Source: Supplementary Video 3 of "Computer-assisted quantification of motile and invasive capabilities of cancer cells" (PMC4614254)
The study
The authors build 2D and 3D cell migration assays with automated image analysis, and use them to test how growth factors and c-Met inhibitors affect the motility of human medulloblastoma cells.

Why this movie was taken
It is the condition without added growth factor in the live microbead assay, the counterpart of a movie with HGF. UW228 human medulloblastoma cells stably expressing lifeact-EGFP, which labels F-actin, were grown as a layer on a Cytodex microcarrier bead and embedded in bovine collagen I. The large round object is the cell-coated bead. EGFP fluorescence is shown in inverted greyscale, so darker means more signal. Single panel, widefield fluorescence, 20x objective, one frame every 30 min for 18 h (37 frames); clock and 50 µm scale bar at lower right.

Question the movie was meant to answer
What do the cells on the bead do over 18 h in collagen without added growth factor; do any extend into or enter the matrix, and if so how, when and how far?

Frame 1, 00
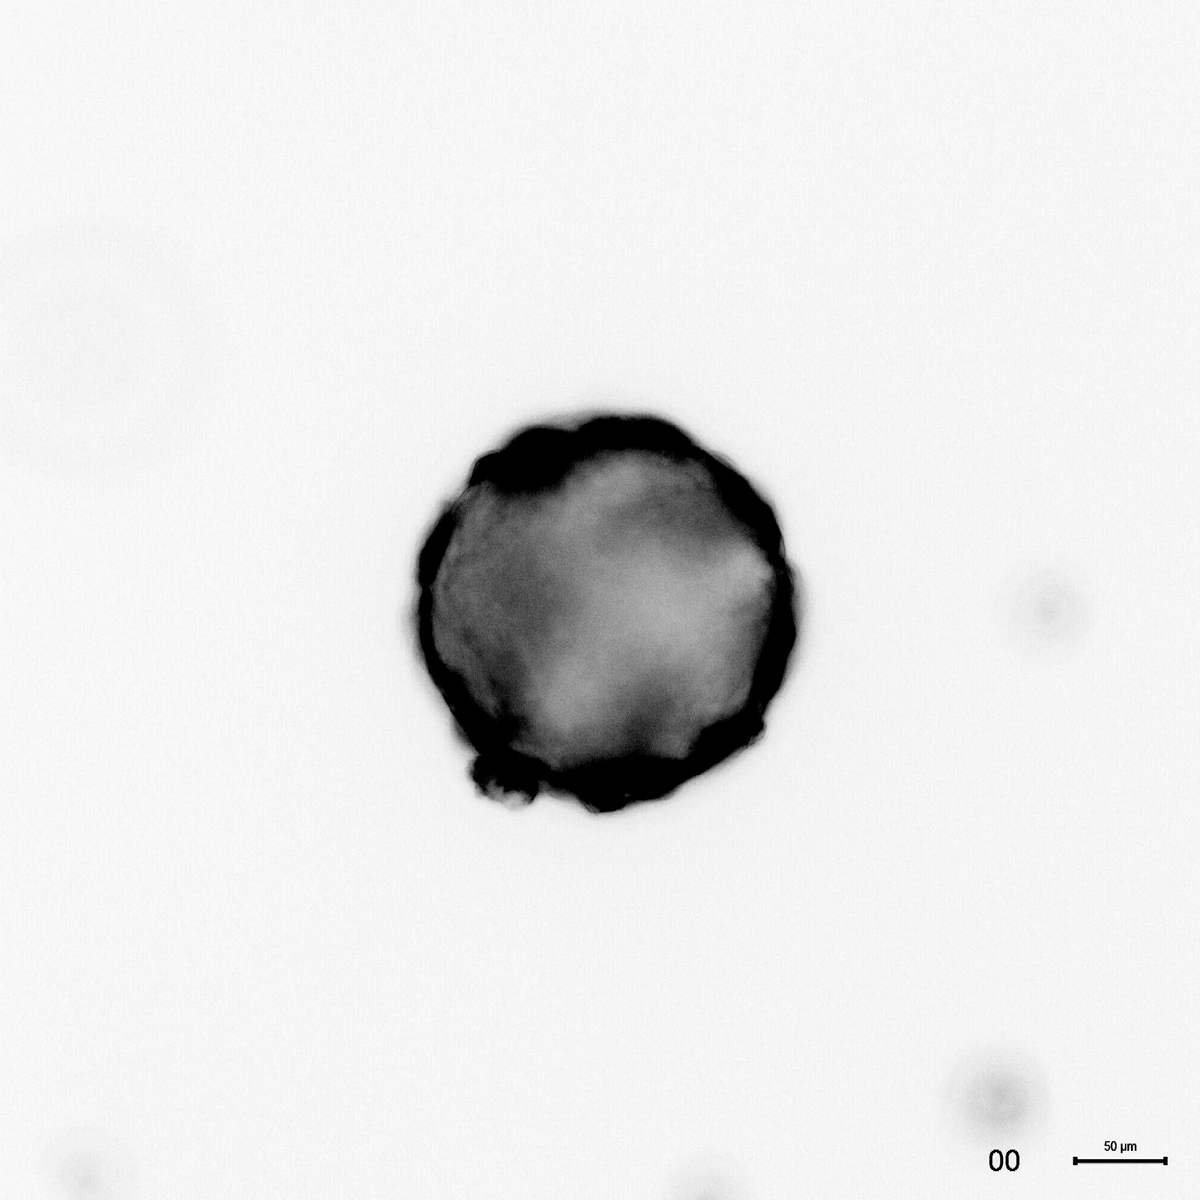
UW228 medulloblastoma cells coat a Cytodex bead about 200 µm across, probably held by integrins to its surface and surrounded by collagen I. To leave, a cell must push actin-driven protrusions into the fibres, grip them, pull with actomyosin and squeeze through or degrade the matrix. In other work HGF activates c-Met in UW228 cells, and it drives massive dissemination of a related line, DAOY, from such beads (PMC4302160). Without added HGF, this movie asks how much invasion the cells manage through their intrinsic motility and signals from collagen itself.

At the start the cells are still confined to the bead. Lifeact-EGFP forms a nearly continuous rim, darkest where the cell layer is seen edge-on and its signal adds up through depth, so the rim's intensity cannot be read as extra cortical actin. The rim's uneven thickness and scalloped outline suggest flattened cells in some stretches and bulging or piled-up cells in others, and the patchy signal over the bead face fits uneven coverage. One knobby cluster projects roughly 20 µm from the lower left margin; its rounded, lobed shape suggests loosely attached, blebbing or dying cells rather than an invading protrusion. No slender extension enters the collagen. The faint blurred spots away from the bead are out of focus, possibly detached cells, and are not evidence of invasion.

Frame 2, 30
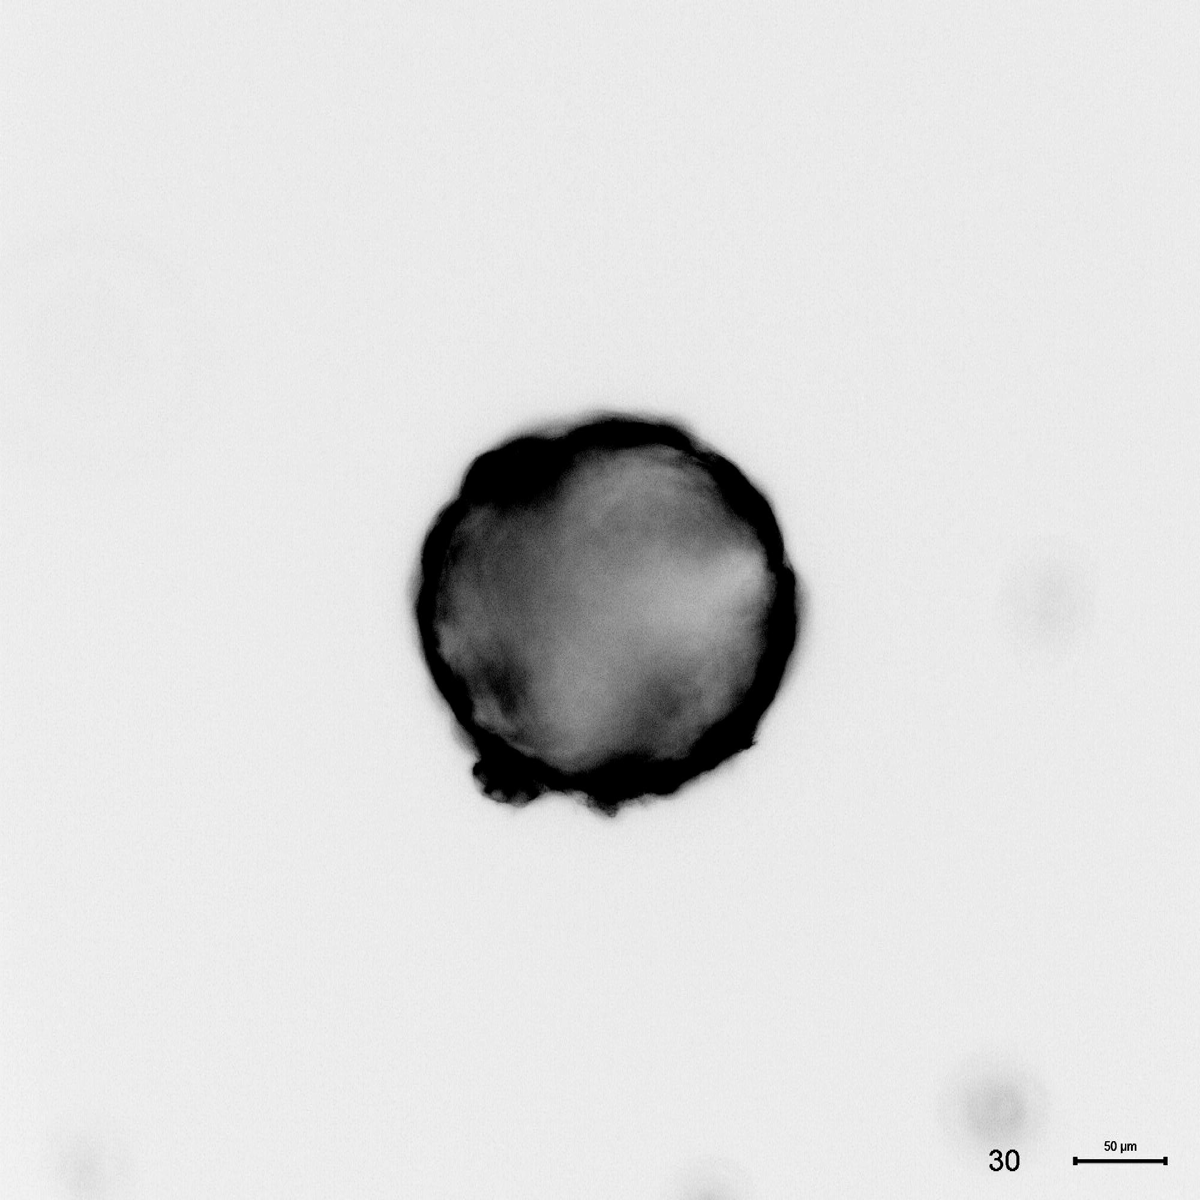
Over the first 30 min, taking the clock as minutes, the medulloblastoma cells rearrange on the bead but do not leave it. The clearest change is at the upper left, where the thick mass has shifted along the margin and the weak stretch of rim beside it has filled in. Patches over the bead face have also changed shape. Cells are probably spreading and crawling over the bead, using actin-driven protrusion and turnover of their adhesions, although a small focus or bead shift could contribute. The overall darker frame means that signal strength should not be read as more F-actin.

At the lower margin, one bulge now ends in a short point a few micrometres long, and another small point sits at the lower right. These could be cells probing the collagen, but they are too short to count as invasion. The knobby cluster stays attached and looks slightly more compact, with no elongation into the matrix, so its viability remains uncertain.

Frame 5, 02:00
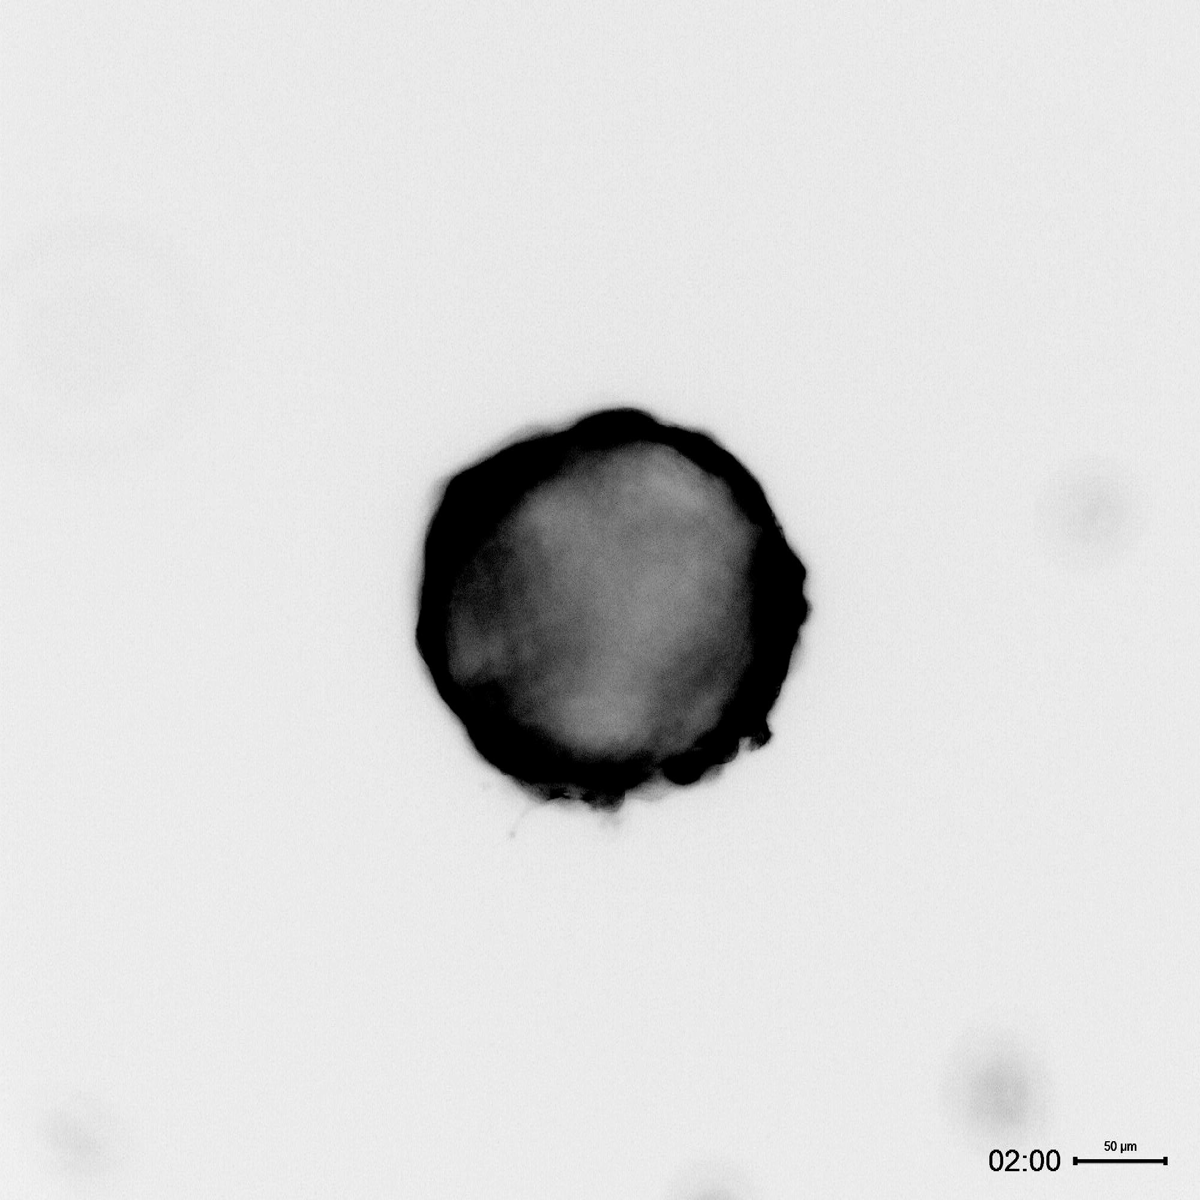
The medulloblastoma cells keep redistributing over the bead and now begin to probe the collagen. The knobby cluster flattens into the layer by 01:30, and the margin there is smooth at 02:00. That weakens my earlier suggestion of dying cells: they were more probably rounded but alive and have respread, although a faint dot left about 10 µm off this margin from 01:30 could be a shed piece. The upper-left mass spreads along the rim, while cells build up on the right margin into a low, scalloped bulge. Patches on the bead face also shift together around the bead by about 10° between 00:30 and 02:00. Either the bead rolls slightly or cells crawl collectively; the rim turns less than the face, which favours some crawling.

At 02:00 a hair-thin process leaves the lower margin and reaches roughly 15–20 µm into the matrix, ending in a small dot. It was absent at 01:30 and extends beyond the cluster's former edge, so it is more likely a new filopodium-like protrusion, perhaps gripping collagen at its tip, than a retraction fibre. A short knob also grows at the lower right. No cell body has followed, so this is exploration without added HGF, not yet invasion.

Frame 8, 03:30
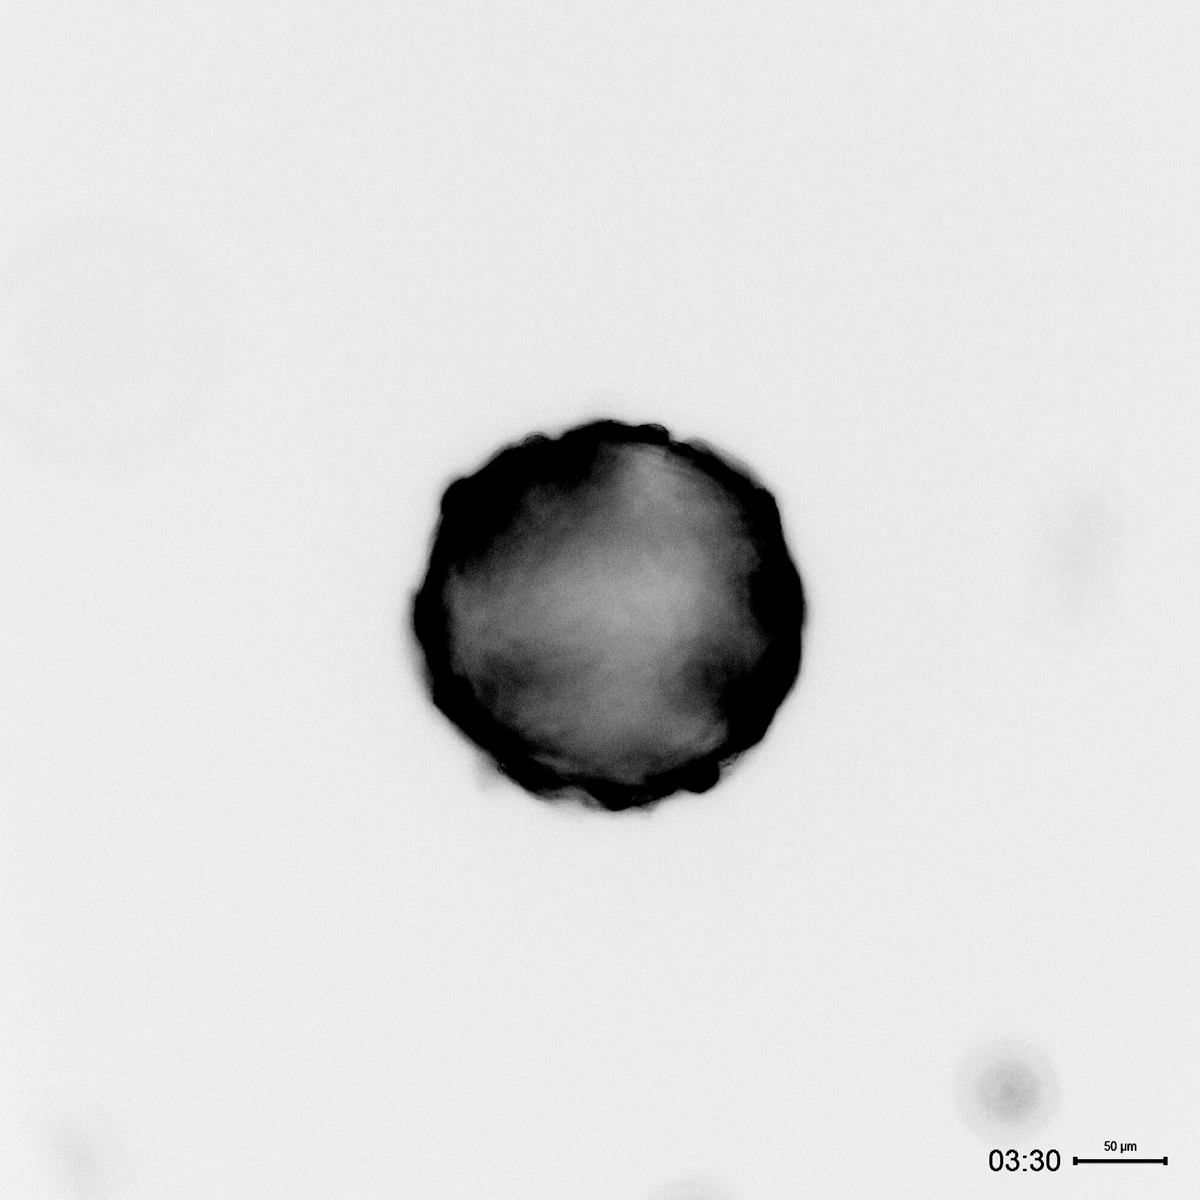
The medulloblastoma cells withdraw their first probes and stay on the bead, so early exploration does not become invasion. The hair-thin process is gone by 02:30, making the firm collagen grip I suggested less likely; its actin core probably disassembled or was pulled back, though it may have left focus. The lower-right knob also disappears by 02:30, and a tiny spike at the upper right is visible only at 03:00. A small, faint rounded bulge at the lower margin, perhaps a bleb, lasts longer: it is barely visible at 02:00, clear at 02:30, and reduced to a short point at 03:00. Most protrusions therefore last about one frame, and none is followed by a cell body.

Within the layer, the right-hand bulge smooths while the lower rim thins and becomes finely scalloped by 03:30. Cells are probably spreading or crawling onto the bead face, where the patches also shift, although a focus change may contribute. One compact, rounded cell or lobe persists at the lower right margin without elongating.

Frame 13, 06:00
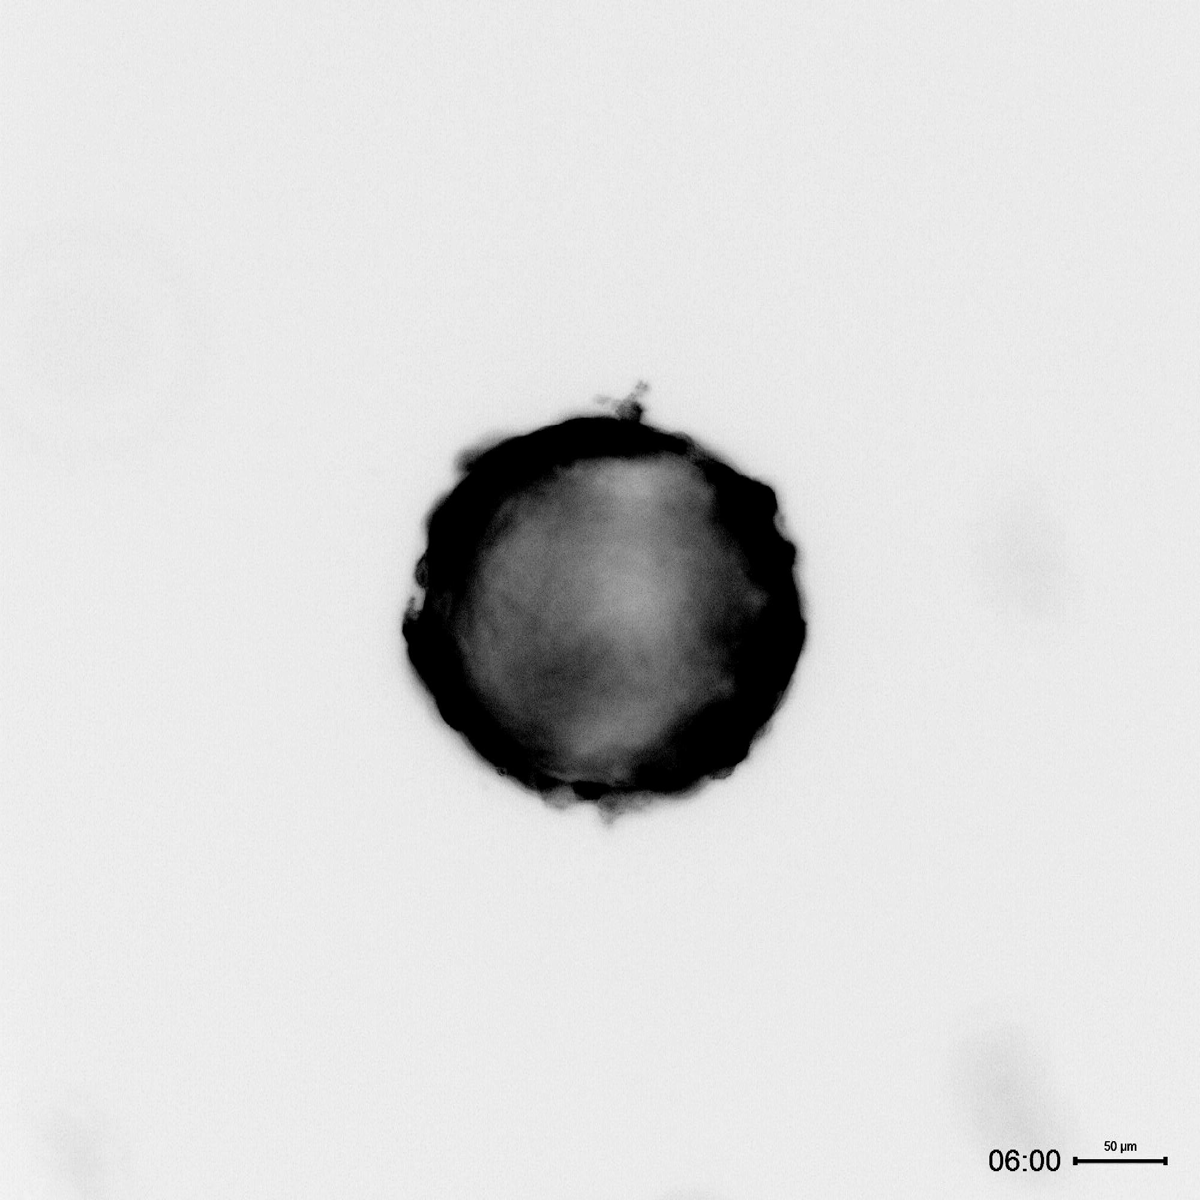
The medulloblastoma cells now send out a more substantial protrusion, still without leaving the bead. At the top margin, thin wisps show at 04:00 and 04:30 and a compact knob at 05:30; by 06:00 a branched, beaded structure reaches about 20 µm into the collagen. Its late, fast growth fits actin-driven branching along fibres, perhaps anchored by integrins, but the beading could also mean blebbing or shedding fragments. Whether it persists and a cell body follows will help decide.

At the lower margin, a faint projection stays in nearly the same place from 04:00, close to the earlier bulge, and forms a point about 10 µm long by 06:00, so some sites keep protruding for hours while others last a single frame. A pale, rounded lobe at the lower right appears at 05:30 and is gone by 06:00, as expected of a bleb.

Cells also keep moving within the layer: a gap in the left rim opens by 05:00 and largely closes by 05:30, probably as neighbours pull apart and respread.

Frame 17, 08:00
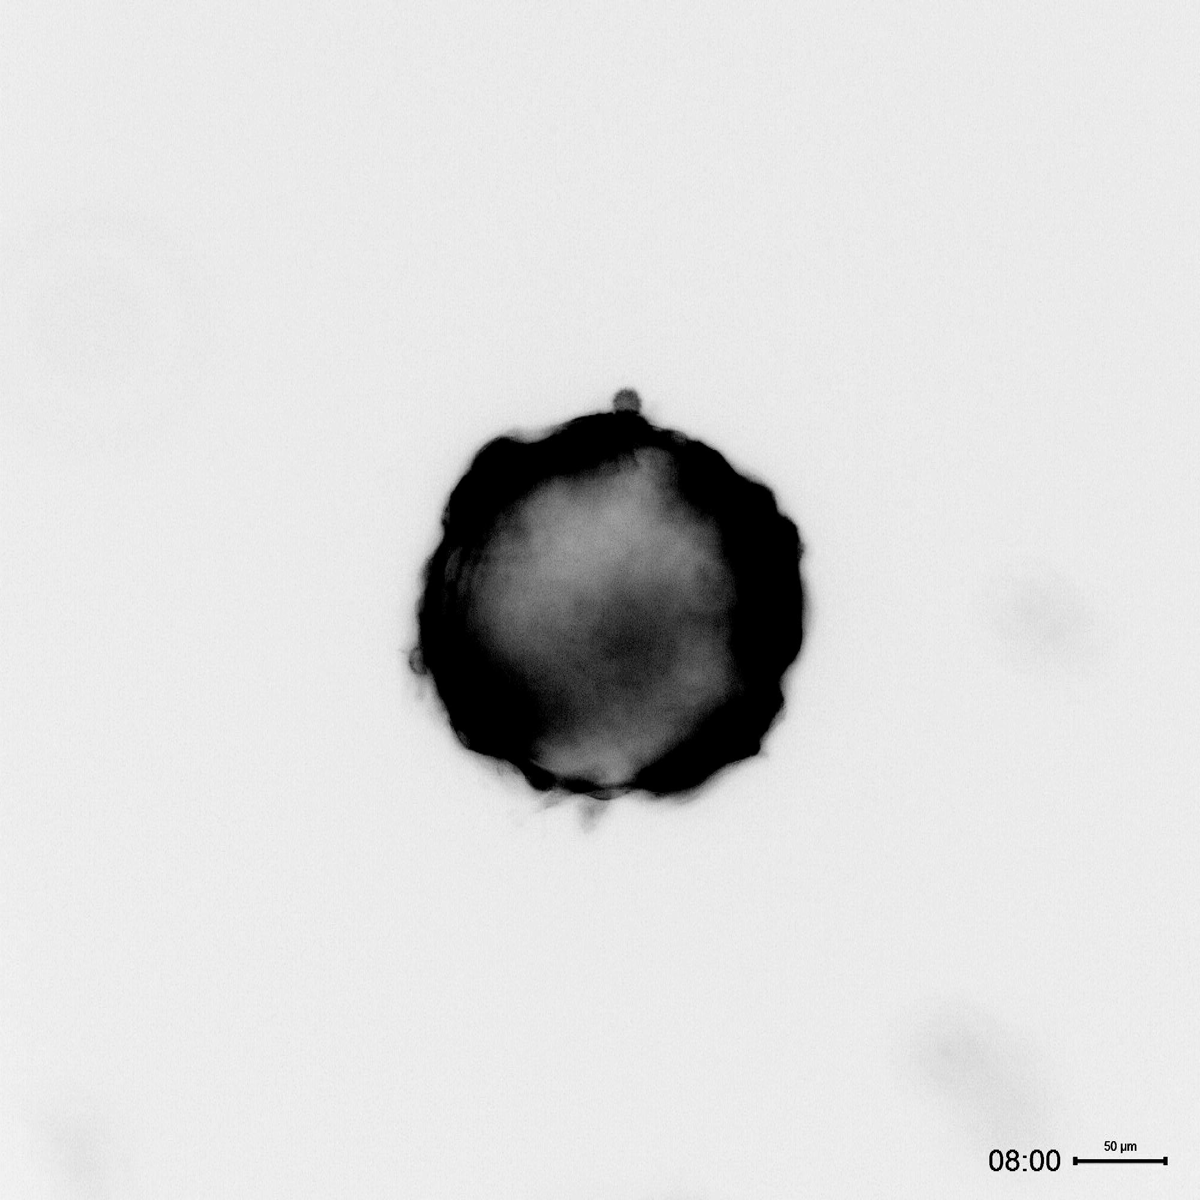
The medulloblastoma cells repeatedly extend and withdraw protrusions at the same few sites without leaving the bead. The top one shrinks to a low cap by 06:30, is thin and branched again at 07:00 from a pointed base, becomes a blunt finger at 07:30 and a rounded knob about 14 µm across at 08:00. Such recovery argues against the fragment shedding I considered earlier. Probably one cell alternates between actin-driven branching along fibres and contraction or blebbing, although the knob could be a cell body starting to emerge.

A second cell on the left margin does the same: a beaded, branched process reaches about 15 µm at 07:00 from a cone-shaped base, as if under tension, and is gone by 07:30. The lower projection rounds into a bulb, then is pointed again at 08:00, with fine strands beside it.

Within the layer, the thick margin spreads inward unevenly and the central patch darkens, consistent with cells crawling or contracting together, though focus may contribute.

